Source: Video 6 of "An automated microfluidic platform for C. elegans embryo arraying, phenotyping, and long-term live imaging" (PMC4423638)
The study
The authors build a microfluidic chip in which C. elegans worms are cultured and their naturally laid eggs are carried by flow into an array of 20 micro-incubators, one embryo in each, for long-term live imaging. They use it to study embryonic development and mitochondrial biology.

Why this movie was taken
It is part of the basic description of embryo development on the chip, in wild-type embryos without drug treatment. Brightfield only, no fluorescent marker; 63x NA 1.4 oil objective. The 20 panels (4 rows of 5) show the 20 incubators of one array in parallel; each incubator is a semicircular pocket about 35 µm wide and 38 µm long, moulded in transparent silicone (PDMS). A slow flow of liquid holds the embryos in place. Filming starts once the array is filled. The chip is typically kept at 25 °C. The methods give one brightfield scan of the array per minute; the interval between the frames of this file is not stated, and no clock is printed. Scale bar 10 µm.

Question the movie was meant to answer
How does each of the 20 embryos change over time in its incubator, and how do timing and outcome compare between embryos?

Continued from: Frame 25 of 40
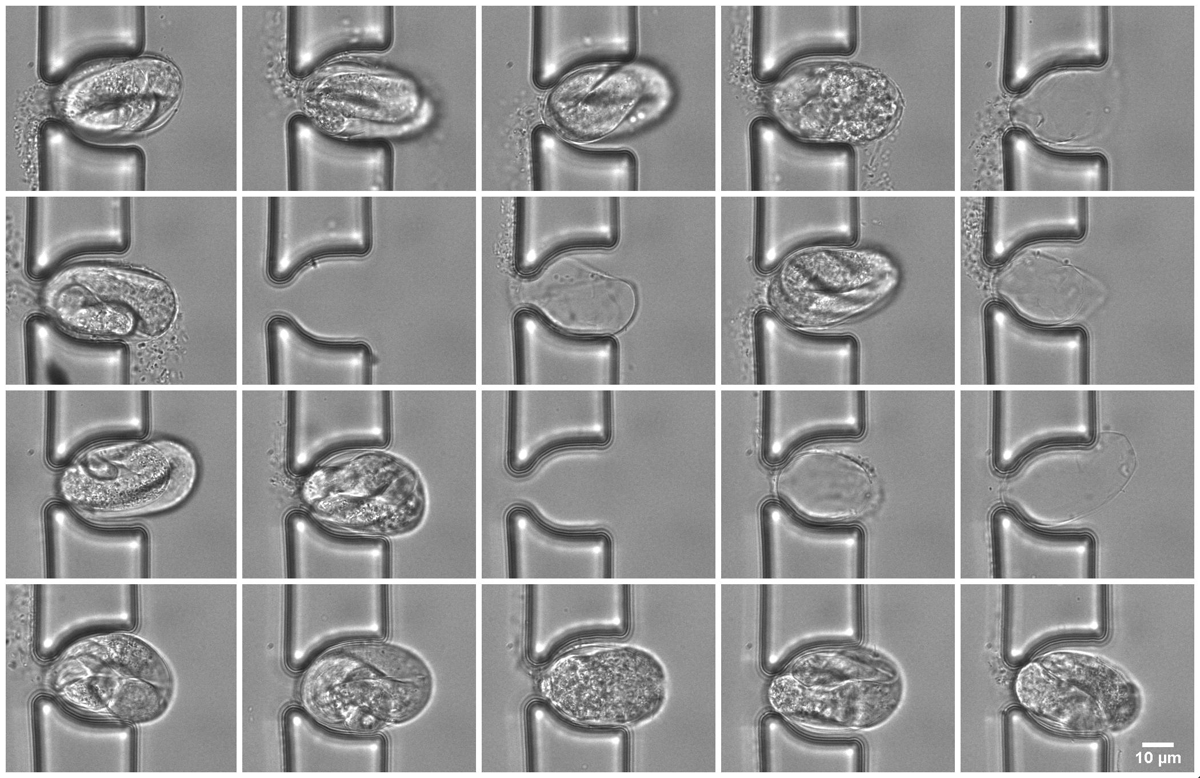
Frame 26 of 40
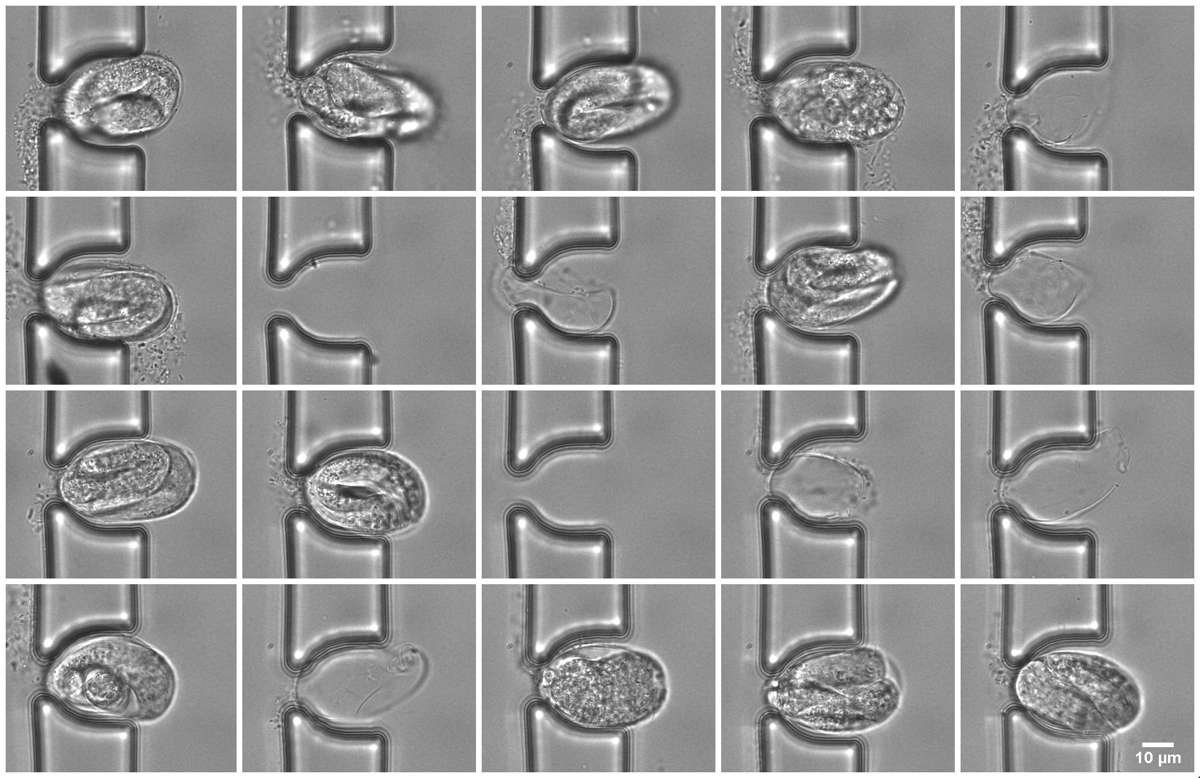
An eighth worm has hatched, from the bottom row's second incubator: a coiled body filled this shell one frame ago, and now only a clear envelope remains, curled and wrinkled near the open end. That damage may mark the escape site, but no exit was caught. The second row's third shell sags further and is drawn toward the channel, as expected once no body props it up.

The bottom row's third embryo changes visibly after a long standstill. The shallow flank notch it has held since about frame 10 widens into a broad indentation, with more clear space between it and the shell and small rounded profiles at both ends. Because the notch barely deepened while neighbours folded into worms, this looks more like a body stalled near comma stage, perhaps pulling away from its shell and shedding cells, than like a younger embryo reaching shaping on schedule. The top row's fourth instead shows more distinct round, vesicle-like lumps without limbs, which strengthens the case for failed morphogenesis or degeneration.

The remaining folded worms re-coil. The third row's first shows a granular hairpin, probably intestine, within a paler outer limb, and the bottom row's last keeps a lengthwise cleft.

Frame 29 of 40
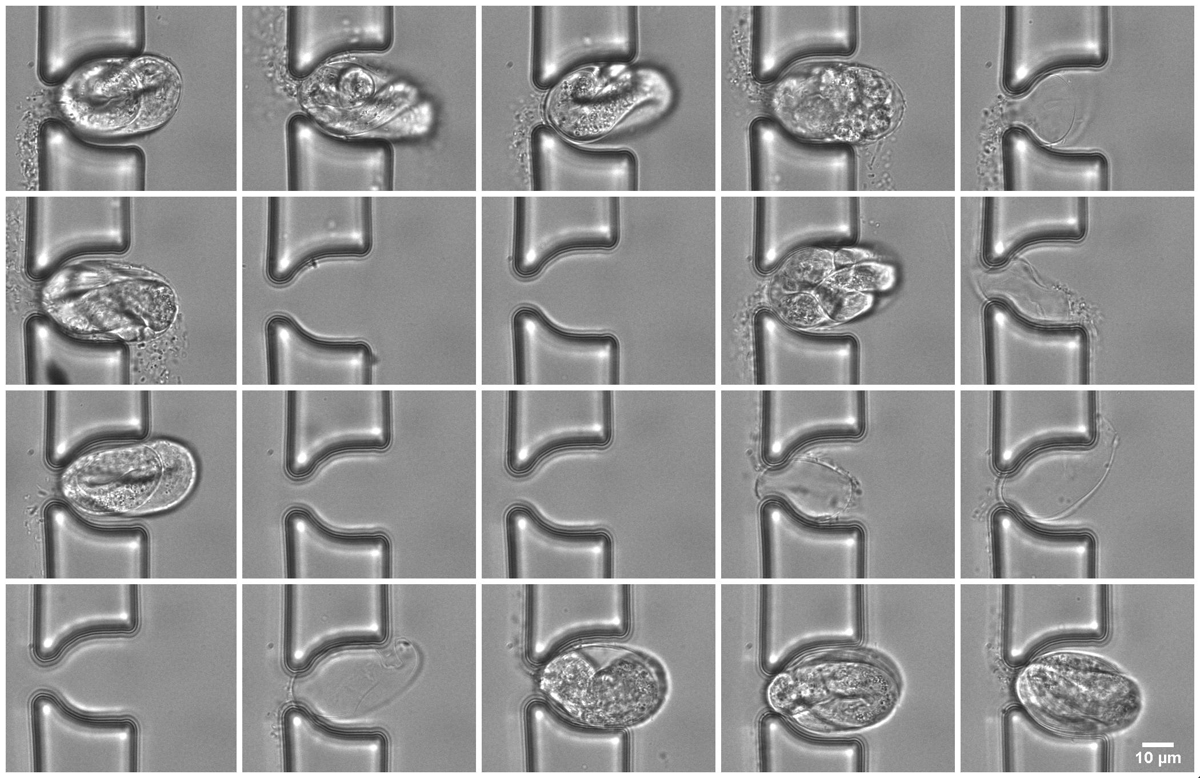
The bottom row's third embryo has begun to move or contract. Its old flank notch becomes a crease, then a boundary setting off a lobe, and finally a deep cleft between two rounded lobes, with clear space in the shell above it. The shapes resemble the comma-like bending of the leaders near the start, but they come more than 15 frames after this embryo's first notch and with far more empty space in the shell. A stalled body now being bent by weak epidermal or muscle contraction is therefore likelier than a younger embryo on a normal course, though the frames cannot tell which tissue pulls.

The third row's second and bottom row's first embryos, still coiled one frame ago, are gone. Both had folded early enough that hatching is likely, but with no shell left behind, loss of the intact egg remains possible. If both hatched, ten of 20 have done so. The second row's third shell has also been cleared from its pocket.

In the second row's fourth, one focal plane cuts several narrow limbs, as expected of a long, tightly coiled worm. The top row's fourth only becomes more coarsely vesiculated, without limbs, strengthening the case for degeneration.

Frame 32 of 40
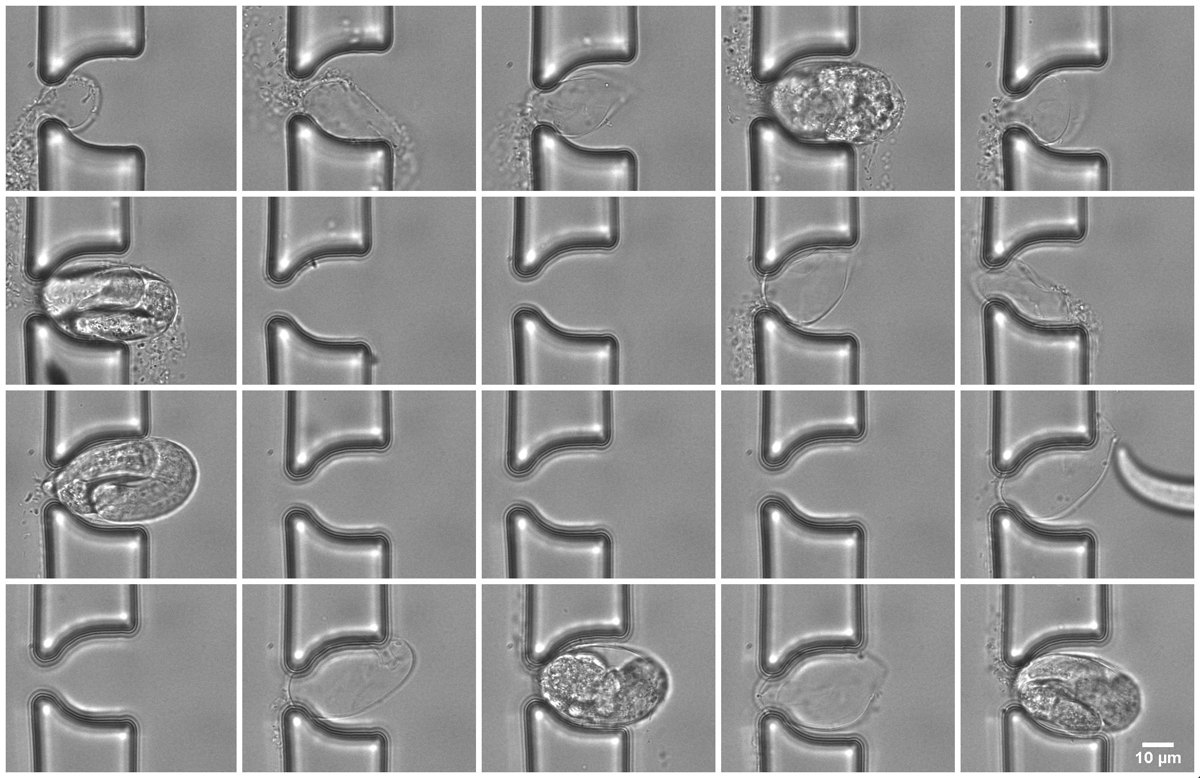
Five more worms have hatched: the top row's second and the bottom row's fourth, then the top row's first and the second row's fourth, then the top row's third. Each leaves a thin, collapsed envelope. Most began folding around frames 8-10, behind the early leaders, so folding order still predicts hatching order. With the two probable exits noted earlier, 15 of 20 have hatched.

Free larvae now appear for the first time. A curved, motion-blurred body sweeps past the second row's second pocket just as the first two of these worms are found to have left, probably an L1 thrashing or being carried by. Two frames later a smooth, tapered body end lies near the third row's last incubator. Neither parent egg can be identified.

The second row's first worm keeps re-coiling. The third row's first has a small nub at the channel end, possibly early shell escape or just egg deformation by flow.

In the bottom row's third embryo, the cleft nearly vanishes and then returns, so turning or weak twitching probably contributes; bright round vesicles gather along it. The last in that row shows a clear hairpin, confirming elongation. The top row's fourth remains coarse and limbless, consistent with failed morphogenesis.

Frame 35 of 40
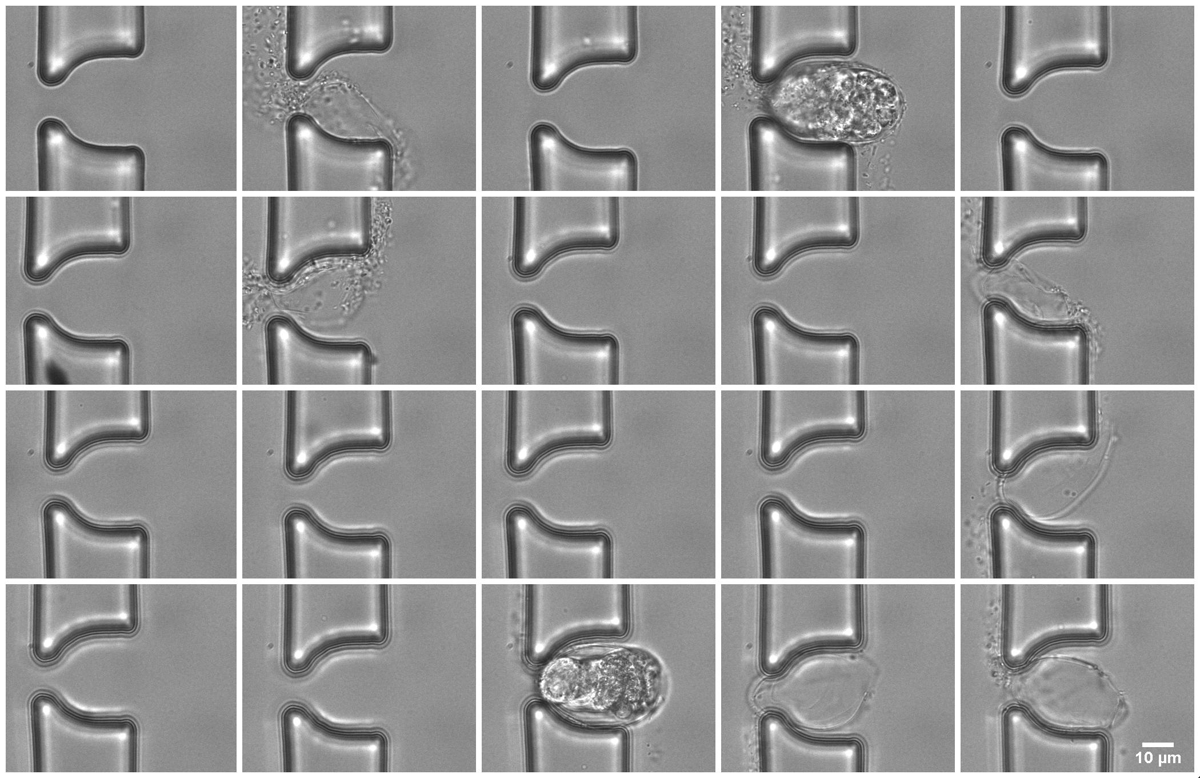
The last of the clearly elongated worms leave in this interval. The third row's first embryo disappears, then the second row's first. Both were long and coiled one frame earlier, so hatching is likely, though no shell remains to confirm it. The bottom row's last then leaves a collapsed envelope, making 18 probable hatchlings of 20. It exits about 23 frames after its first cross-wise boundary formed, the same lag as in earlier embryos whose first crease could be dated, so it was probably a younger embryo developing at a similar rate.

Several spent shells leave their pockets, and one appears in the long-empty second incubator of the second row, probably carried there by flow, so a shell's location alone no longer identifies its owner.

The bottom row's third embryo shows clefts on opposite sides and ends as a waisted granular body surrounded by clear fluid and round vesicles, suggesting turning or twitching. About 25 frames after its first notch it still has no narrow limbs, although normal embryos hatch within that span, so stalled elongation is the better reading. The top row's fourth remains vesiculated and limbless.

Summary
Embryos carry maternal yolk inside a shell, so they can develop while held in flow. The movie begins with granular ovoids, a few already indented. By frame 6, leaders are folding, consistent with epidermal actomyosin squeezing each body longer inside an unyielding shell. By frame 12, all but the top row's fourth have at least begun to bend. Folded bodies re-coil between frames, from about frame 5 in the leaders and later in the rest, probably because body-wall muscle is rolling them; around frame 16, tilting of whole eggs adds to this. In other work, that muscle pull is also needed for elongation beyond two-fold (PMC11189629).

Larvae leave from frame 21 to frame 35: two leaders at 21 and 22, a third at 24, four at 25, and the rest by 35. Eighteen probably hatched; some left no shell, so loss of an egg cannot be excluded. The top row's fourth became vesiculated. The bottom row's third notched at about frame 10, hardly changed until frame 26, then bent without forming narrow limbs. Frames 36-40 repeat frame 35.

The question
Eighteen of 20 embryos follow one programme: ovoid, folding, re-coiling, probable hatching. Their exits span 14 frames, and hatching order closely repeats folding order (rank correlation about 0.96). In the 15 whose first crease could be dated, hatching followed 21-26 frames later, 23 on average, whether they started early or late. Unequal starting age therefore explains nearly all of the spread, and unequal rate little. The two that had not hatched when the movie ends are probably failures; the authors' title says filming ran to hatching of the last live embryo.

The movie answers well for order and outcome; frames 1, 12, 19, 25 and 35 compare these best. Durations can only be inferred: a clocked embryo on the same chip took about 5.7 hours from crease to hatching, so one frame is probably near 15 minutes and the exits span about 3.5 hours. Cell counts, exact fold stages and the cause of the two failures are beyond it, because one focal plane is shown.

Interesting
First, the two unhatched embryos fail differently. The top row's fourth draws its granular mass back from one end and grows coarse, round vesicles without limbs, suggesting failed morphogenesis and death. The bottom row's third began to bend nearly in step with its neighbours, stalled for some 15 frames, possibly shed cells, then moved as a waisted body in clear fluid, suggesting blocked elongation with some contraction left. I am fairly sure they are abnormal, unsure why. Epidermal-junction and muscle reporters, plus sibling embryos off chip, would separate tissue defects from handling or oxygen effects.

Second, the crease-to-hatching lag is nearly constant, varying by only about one frame around its mean, hinting at a well-regulated late timetable. Confidence is good for the similarity, moderate for its exact value, because turning blurs crease onset and the longest egg was slowest. Loading two-cell embryos with known intervals would test it.

Third, spent shells vary: the third row's last keeps an oval outline for several frames, others sag, and some are drawn into the channel. Shells may soften unevenly at hatching, or flow may deform them differently; I am unsure. Fast imaging of chitin-labelled shells, with stiffness measurements and hatching-enzyme mutants, would tell.

